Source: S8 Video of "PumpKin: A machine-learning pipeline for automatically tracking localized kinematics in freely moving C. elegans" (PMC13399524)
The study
The authors film single, freely moving day 1 adult C. elegans in brightfield and use software to follow the grinder, a pharyngeal structure that processes food and moves with each pump, to measure pumping (feeding) rate.

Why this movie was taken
It is an additional example of grinder tracking in a worm moving on agar. No fluorescent label is used. The 250 by 250 pixel view is a crop that a first detector (Faster R-CNN) re-centres in each frame on the pharyngeal bulb, the part of the pharynx containing the grinder, so the crop follows the worm. The orange box is taken to be the second detector's grinder label. The plate could also be moved by hand during recording. Strain (N2 wild type or eat-2 mutant) and prior feeding are not given for this clip. Recordings in the study were 30 s at 22 frames per second; many frames in this file appear duplicated. No clock or scale bar.

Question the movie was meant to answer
Where does the detector place the grinder in each frame as the worm moves, and does the box stay on it?

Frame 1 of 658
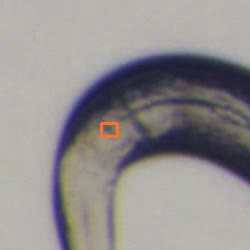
The pharynx of this adult worm is a muscular feeding tube whose terminal bulb lies at the bend, joining the clearer head region to the darker, granule-filled intestine. From other work, each pump is a near-synchronous contraction and relaxation of pharyngeal muscle: contraction in the corpus and anterior isthmus opens the lumen and draws in bacteria, while muscle cells in the terminal bulb move the grinder's hardened cuticle plates, which break the bacteria before they pass through the valve into the gut. MC motor neurons drive fast pumping through the EAT-2 acetylcholine receptor, reaching roughly four to five pumps per second on food. The grinder's motion can therefore report feeding, provided it is separated from the motion of the head and body.

Here the body is sharply curved around the bulb, presumably because body-wall muscle is shorter on the inner side of the bend. The grinder label encloses a small dark spot inside the pale bulb, a plausible position for the cuticle plates. Behind the bulb, a dark line running along the body's axis is probably the intestinal lumen. A single frame cannot show whether the pharynx is pumping or which way the worm is crawling.

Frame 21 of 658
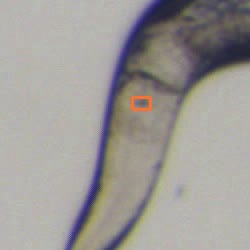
The worm is bending its head and neck independently of the trunk, while the bend moves backward past the pharynx. The head first straightens, curls back toward the inner side, then swings outward, leaving the bulb in a straighter neck and the main bend over the anterior intestine. Such a head-to-tail shift fits forward crawling, in which body-wall muscles on opposite sides contract in alternation and posterior segments follow the head's bends. The re-centred crop hides how far the worm travels.

The grinder label mostly sits on the dark spot just ahead of the transverse line that probably marks the bulb's junction with the intestine, but not always. Near frame 7, during the head swing, it lies on plain neck tissue more than twice its usual distance from that line, while the bulb itself looks folded. Near frame 19 the label is absent although the spot is plainly visible. Behind the line, a pale region becomes clearer as the dark lumen line fades near it; body roll or focus could explain this, as could a change in the gut lumen. The spot's outline changes too, but the body turns with it, so these shape changes do not establish individual pumps.

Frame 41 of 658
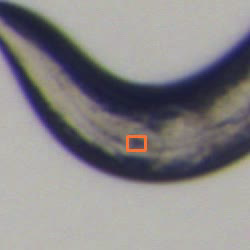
The worm is crawling forward as a new bend, opposite to the one over the anterior intestine, travels back along its body. The head curls first, the bend spreads through the neck, and its deepest point now lies near the terminal bulb while the head begins to bend back the other way. This probably reflects alternating dorsal and ventral muscle contraction, with stretch feedback passing the bend rearward, as known from other work. A speck probably on the agar passes from beside the neck to behind the bulb, so the bulb advanced headward; this strengthens the forward-crawling reading.

The grinder label stays on the dark spot ahead of the intestinal junction, even as that boundary blurs and the body edges thicken, probably through roll or focus. Dark lines ahead of the bulb are probably the pharyngeal lumen. The spot fades and then darkens, but at four to five pumps per second a cycle lasts only about five frames, so these views cannot resolve pumping.

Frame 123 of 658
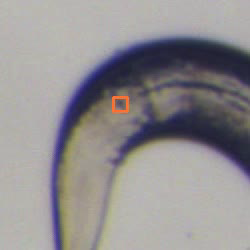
The worm drives one deep bend over the bulb, then holds it there while its head swings in and out. The head first curls to the same side as the old bend, then turns the other way by about frame 65, and the new bend settles round the bulb as specks on the agar slip tailward. It does not alternate again: the bulb stays bent to this side to the end of the interval, so the later neck curl belongs to the same bend. Forward progress almost stops for under a second, around frames 97–115, when a speck beside the outer edge hardly moves relative to the bulb's rear boundary. In this pause the head opens outward until the neck is nearly straight, curls back, and only then does the bulb advance again. This looks like head casting during a brief pause, with neck muscle switching sides faster than the trunk follows.

The pale zone behind the bulb keeps returning between two transverse boundaries, so it is probably the most anterior intestine, where the first ring of gut cells lies, rather than a brief lumen opening as I earlier allowed. The likely gut lumen runs backward from its front edge.

The label sits on the spot in most views, but near frame 93 it jumps behind the junction to a dark patch of the anterior intestine, and near frame 113 it is absent. These are detection errors. The spot's variation still cannot establish pumping.

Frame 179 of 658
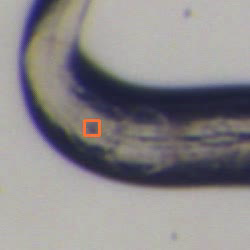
The worm crawls forward and then backs up in two steps. At first an opposite bend enters the neck and reaches the bulb, while specks probably on the agar slip tailward past the worm, so the bulb is advancing. From about frame 157 to 167 the same specks shift headward relative to the bulb while the neck straightens. The bulb then edges forward again as the head curls deeply, and by frame 179 the sharp bend lies in the neck ahead of it. A moved plate would carry worm and specks together, so this is probably a reversal with a hesitation in it. In other work, AVA-class command neurons drive A-type motor neurons in reversals, sending bends tail to head [PMC5780044]. The sharp final neck bend could be part of such a wave or a separate head swing that begins a turn.

The grinder remains visible ahead of the intestinal junction, but its label is absent near frame 161, with only a trace at the crop's corner. That is a detection lapse, not evidence of a missed pump; the label then returns to the spot. The gut lumen line now crosses the pale zone, supporting its identity as anterior intestine.

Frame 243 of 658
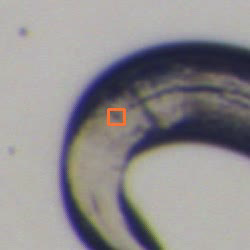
The worm continues to back up in fits and starts before it resumes forward crawling. Specks shift headward past the bulb until about frame 189 as the neck straightens. The bulb then stops and edges forward while the head swings back to the same side, bending the neck deeply by frames 197–205. That bend settles behind the bulb, the neck straightens, and from about frame 213 to 227 specks again move headward, so the worm backs up a second time. With the first retreat before this interval, the halting reversal lasts about 3 s. A deep opposite bend then enters the head and neck and spreads over the bulb and anterior intestine by frame 243, while specks slip tailward from about frame 235. This head-to-tail order suggests that the forward circuit (AVB and B-type motor neurons in other work) has taken over, though neural activity is not seen.

The grinder label stays on the dark spot just ahead of the bulb's now-crisp rounded rear edge, where the gut lumen line begins. Its wider box near frames 200–211 probably reflects the bulb's turning, since pumping remains unresolved here.

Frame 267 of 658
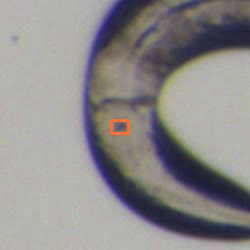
The worm keeps crawling forward while holding its front end bent to one side, probably steering into a sharp turn. Specks on the agar slip steadily tailward past the bulb, fastest at first and slowest around frames 251–259. During this slowdown the head swings partly outward and the neck straightens, leaving the deep bend behind the bulb. The head then curls back to the same side, and by frame 267 the neck and anterior intestine form one continuous U around the bulb. In other work, worms often reorient after a reversal by bending deeply, usually ventrally, as in an omega turn. Here I cannot tell ventral from dorsal, and with most of the body out of view this could instead be a strongly biased forward curve.

The grinder label stays on the dark spot just ahead of the pharynx–intestine boundary. The spot mostly looks like a bar across the bulb, then becomes more compact and darker. Grinder plate movement, roll or focus could each explain this, so it is not a countable pump.

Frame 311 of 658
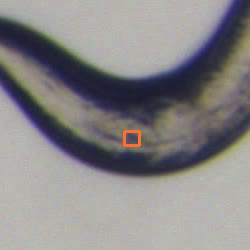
The worm carries on forward and swings its front end out of the deep curve, so the U around the bulb was one phase of a travelling wave. This weakens my sharp-turn reading and favours a strongly biased forward curve. First the neck straightens, leaving the old bend behind the bulb; then an opposite bend enters the neck, reaches the bulb by about frame 296 and deepens until the head hooks round near frame 304. By frame 311 the head has opened outward again while the bend remains over the bulb. Specks slip tailward past the bulb through frame 289, confirming forward progress. Body-wall muscle contraction has probably switched sides, head first.

The grinder label stays on the spot throughout, even when the crisp pharynx–intestine boundary blurs after frame 296, probably through roll or focus. A dark line now leads into the spot from ahead, as expected if the pharyngeal lumen meets the grinder there. The spot pales, then darkens, but single pumps remain unresolved.

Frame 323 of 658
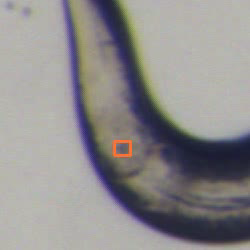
The worm passes its deep bend rearward while its head swings faster than the trunk follows. The bulb starts inside the curve; the head, just opened outward, curls back to the inner side by about frame 315. The neck then straightens and the head leans outward by frame 323, leaving the bend over the anterior intestine. That order fits a continuing forward wave, although no speck can be followed here to confirm progress. The extra in-and-out swing within one body bend suggests head casting, which in other work uses head motor neurons such as RMD and SMD to sample surroundings or steer.

As the neck straightens, the bulb's rear edge sharpens and paired dark lines, probably the gut lumen's walls, run back from it. A short transverse line far ahead of the grinder keeps its distance, so it belongs to the worm, perhaps to the metacorpus. The label stays on the grinder spot, which pales late; with no repeated stroke relative to the bulb, this cannot be called a pump.

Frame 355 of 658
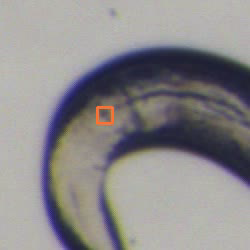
The worm drives a new bend, opposite to the last one, from its head back over the bulb while crawling forward, so the recent head swings now lead into a full change of side. The neck straightens and the old bend passes behind the bulb by about frame 334. The head then curls hard the other way, its tip hooking round near frame 344, and by frame 355 the curve encloses the bulb. Specks first slip tailward, then pass along the outside of the bend, so the bulb follows the curved path the head opened. Body-wall muscle on the new inner side is probably contracting from front to back as the opposite side relaxes.

The gut lumen shifts toward the outer side of the bend and sharpens into a continuous line running almost to the grinder, probably through body roll or focus. The label stays on the grinder spot, darkest near frame 344, when the bulb is also reorienting; this still does not establish a pump.

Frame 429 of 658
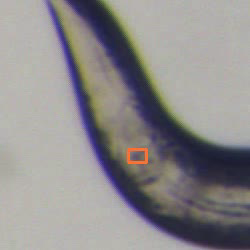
The worm pauses with its bulb making quick back-and-forth strokes, then completes another change of side. The neck straightens first, putting the old bend behind the bulb. From about frame 361 to 377 a nearby speck hardly moves relative to the pharynx–intestine boundary, so forward progress nearly stops. In this pause the labelled dark spot moves back to that boundary near frames 365, 369 and 373, returning partly toward its usual place between them, while the gut lumen and pale anterior gut behind it keep their form. A dark fold appears ahead of the spot each time. This repeated stroke relative to the boundary is the best sign of pumping so far: in other work the grinder shifts backward when the pharynx contracts [PMC5296638]. At 22 frames per second the strokes come about five per second. However, they alternate between successive views, so the rate is uncertain, and the label may be catching the boundary rather than the grinder itself.

Forward crawling then resumes. An opposite bend enters the head, leaving the bulb in a straight stretch near frame 380, and reaches the bulb by frame 404. The head curls deeper by frame 417, then opens outward while the trunk still holds the bend. Since about frame 267, opposite bends have reached the bulb roughly every 45–55 frames, so a full cycle takes 4–5 s, much slower than these strokes.

Later the label stays on the grinder, its box shape partly following neck orientation.

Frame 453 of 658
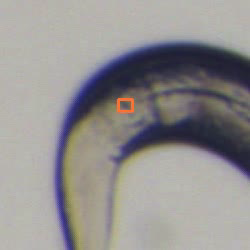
The worm drives the next opposite bend from head to bulb while crawling forward. At first the bulb sits between two opposing curves, with the old one leaving over the anterior intestine. The head then curls the other way, its tip hooking under near frame 445, and by frame 453 the bend encloses the bulb. A faint mark probably on the agar slips from beside the neck to behind the bulb, on the inner side of the curve, confirming progress. The bulb changes side about 48 frames after the last change, like the earlier ones, so alternating body-wall contraction continues without a pause.

The gut lumen becomes a single sharp line and, around frames 445–449, runs through the pharynx–intestine junction almost to the grinder. It did so in the similar bend near frame 355, which points to repeatable roll or focus rather than a gut event.

The label stays on the grinder, tall and narrow when the neck lies level at frame 449, again following orientation; pumps remain unresolved.

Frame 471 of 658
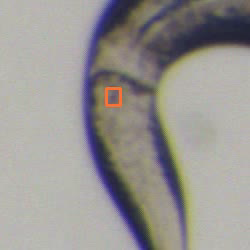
The worm passes its latest bend rearward as the front end advances: the curve that held the bulb now lies over the anterior intestine, leaving the bulb in a nearly straight neck. The neck first leans further to the inner side, then begins to open outward by about frame 468. The faint agar mark inside the curve slips tailward past the bulb, quickly at first and hardly at all after frame 468. Body-wall muscle contraction is probably leaving the neck and moving into the trunk, setting up the next change of side.

The pharynx–intestine boundary stays distinct, while the gut lumen line fades across the pale anterior gut, again probably through roll or focus.

The label stays on the grinder but goes from wide to compact at frames 463–467, wide again at 469, then tall at 471, with little change in neck direction. The spot also moves closer to the boundary by roughly a fifth at frame 465, regains its spacing by 469 and closes in again at 471. Orientation therefore explains box shape less well than I proposed. Plate movement is a good candidate, since the spot's place and shape both change and return, and it would fit one or two pumps like those suspected near frame 370. The shift is small, though, so detector jitter or contrast could also contribute, and I would not count pumps from it.

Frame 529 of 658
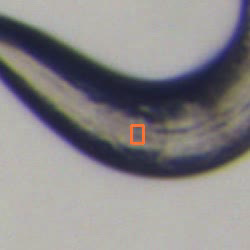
The worm completes another change of side and keeps crawling forward. The old bend has left the bulb by frame 481, while a new opposite curve is already entering the head. The head hooks round by frame 490, the bend reaches the bulb near frame 500, and by frames 519–529 the neck has straightened as the curve moves over the bulb and anterior gut. Agar specks slip tailward past the bulb, confirming progress. This arrival comes roughly 45–50 frames after the last, so the alternating body-wall contraction holds its rhythm.

The pharynx–intestine boundary is crisp through frame 510, then blurs as the body edges thicken and the gut lumen sharpens almost to the bulb. Since this bend is opposite to those at frames 355 and 449, that appearance is not tied to one side, which fits focus or roll.

The label stays on the grinder, wide at frames 490–510 and narrow once the neck runs more across the view. Orientation thus still explains part of its shape, and pumps remain unresolved.

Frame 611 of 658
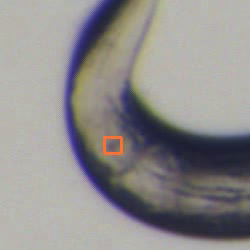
The worm completes two changes of side, each led by the head. The old curve has moved behind the bulb by frame 543 as the head turns the other way; the new bend lies just ahead of the bulb at frame 556 and encloses it by frame 570. The neck straightens by frame 584, the next opposite bend reaches the bulb near frame 597, and by frame 611 it is deep. This order fits forward crawling, though no speck confirms progress. The bulb switches side about 60 frames after its previous switch and again 48 frames later. Half-cycles are thus a little less even than I implied, perhaps from steering or uneven bending, while the full cycle still takes roughly 5 s.

The label sits on the grinder in most views, but near frame 583 it is absent, just as the neck swings straight and several dark folds appear inside the bulb. Before that, the spot shifts toward the pharynx–intestine boundary at frames 573–575, is farther from it at 577 and nearer again at 581, while the neighbouring gut keeps its form. This resembles the strokes near frame 370, so a few pumps are possible, but the head swing overlaps the last shift and the rate cannot be read. The box is wide at frame 543 but narrow at 556 and 597, although the bulb lies nearly level each time, so orientation cannot explain all its shape.

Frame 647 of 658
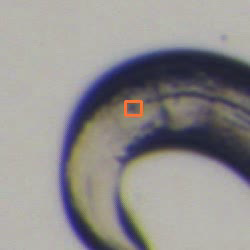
The worm completes another change of side while crawling forward. The neck straightens by frame 617, leaving the old bend behind the bulb; the head curls the opposite way by 623, and the new bend encloses the bulb by about 629–635. It then deepens over the bulb as the neck turns further inward. A speck slips tailward past the bulb, and a fainter mark does so later, confirming progress. The bulb switches side roughly 35 frames after the last switch, the shortest half-cycle in some time, so the latest full cycle is just under 4 s rather than about 5 s. Body-wall muscle on the new inner side is probably contracting head first, with faster switching.

The gut lumen again sharpens along the outer side, passing through the pharynx–intestine junction, where the valve lies, toward the grinder. It did so in the same-side bends near frames 355 and 449, which fits bending, roll or focus rather than a feeding event.

The label stays on the grinder, wide at 617 and compact later; pumps remain unresolved.

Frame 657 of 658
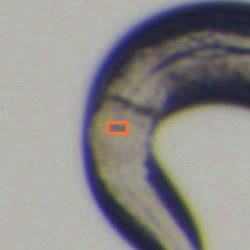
The worm keeps crawling forward and moves its bulb out of the tightest part of the curve. The speck outside the bend slips steadily tailward past the bulb until it leaves view, while the neck straightens ahead and the bend settles over the bulb and anterior intestine. Body-wall contraction on the inner side is probably moving from neck to trunk, but the head has not begun an opposite bend here.

As the bulb turns, the pharynx–intestine boundary resolves into one crisp line. The gut lumen, which had run through it, fades across the pale anterior gut, while a fainter parallel line, probably its other wall, shows farther back. The same sequence followed the bend near frame 449, so roll or focus tied to bend phase still fits best.

The label stays on the grinder, which widens from a compact spot to a bar across the pharyngeal axis as the neck steepens. This gradual change, with no return stroke, fits orientation; sampling this sparse over under half a second cannot exclude pumping.

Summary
Two muscle systems work together in this worm. Body-wall muscle, contracting alternately on opposite sides, moves the animal, while pharyngeal muscle pumps food and drives the grinder in the terminal bulb. The first is resolved clearly, the second only in brief moments. The worm mostly crawls forward: bends start in the head, sweep over the bulb and pass into the trunk while agar specks slip tailward. It pauses near 4.5–5 s, casting its head while the trunk holds its bend. From about 7 to 10 s (frames 157–227) it probably reverses in fits and starts, with specks shifting headward relative to the bulb at least three times, before crawling forward again. In other work, such switches use AVA/A-type and AVB/B-type motor circuits; neural activity is not visible here. A deep curve near 12 s looked like a sharp turn but unwound as part of a travelling wave. From 13 s on, the bends kept changing sides, with full cycles of about 4–5 s. Near 16.5–17 s (frames 361–377) forward progress nearly stopped and the labelled spot moved repeatedly to the pharynx–intestine boundary and back, probably a short bout of pumping. Weaker shifts occurred near frames 465–471 and 573–581. Whether the worm swallowed food is unknown.

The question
The movie answers this largely. The detector usually places its label on a small dark spot inside the terminal bulb, just ahead of the pharynx–intestine boundary, where the grinder should lie. The label follows the spot through bends to both sides, including when the boundary blurs. Among the 329 frames checked, every second one of the file, the label is absent in four (19, 113, 161 and 583) and clearly misplaced in two: on the neck ahead of the bulb at frame 7 and in the anterior intestine at frame 93. At frames 365, 369 and 373 it sits at the boundary, where it marks either a grinder drawn backward or the boundary itself. The lapses are single views, and several fall during head swings. No independent marker confirms the spot's identity. The label's shape depends only partly on neck orientation. Stable placement therefore does not by itself show that pumps are counted correctly.

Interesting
The spot's repeated strokes near frames 361–377 come about five per second, close to fast pumping on food, whereas pumping off food is usually slower and irregular [PMC9462848]. I am fairly sure of the back-and-forth, less sure that the grinder itself moves, and unsure of the rate because it alternates between successive views. Filming at 50–100 frames per second with a fluorescent pharyngeal muscle marker would settle it.

The head swings in and out while the trunk holds one bend, near frames 97–119 and again near 311–323. This could be head casting that samples the surroundings; I am fairly sure of the swings but not of their purpose. Wider-field tracking in an odour gradient, with RMD or SMD neurons silenced, would test it.

The intervals between side switches at the bulb are uneven late in the movie: about 47, 59, 48, then 34 frames. This could reflect steering or a change of speed. I am fairly sure of the unevenness but not its cause. Whole-body curvature analysis with the worm's path and dorsal–ventral orientation would separate these.

The gut lumen line sharpens and reaches through the valve region toward the grinder in similar same-side bends near frames 355, 449 and 647. Roll or focus is likeliest, but bending might squeeze the lumen. A fluorescent gut-lumen marker imaged in 3D, or fluorescent beads fed to the worm, would tell.

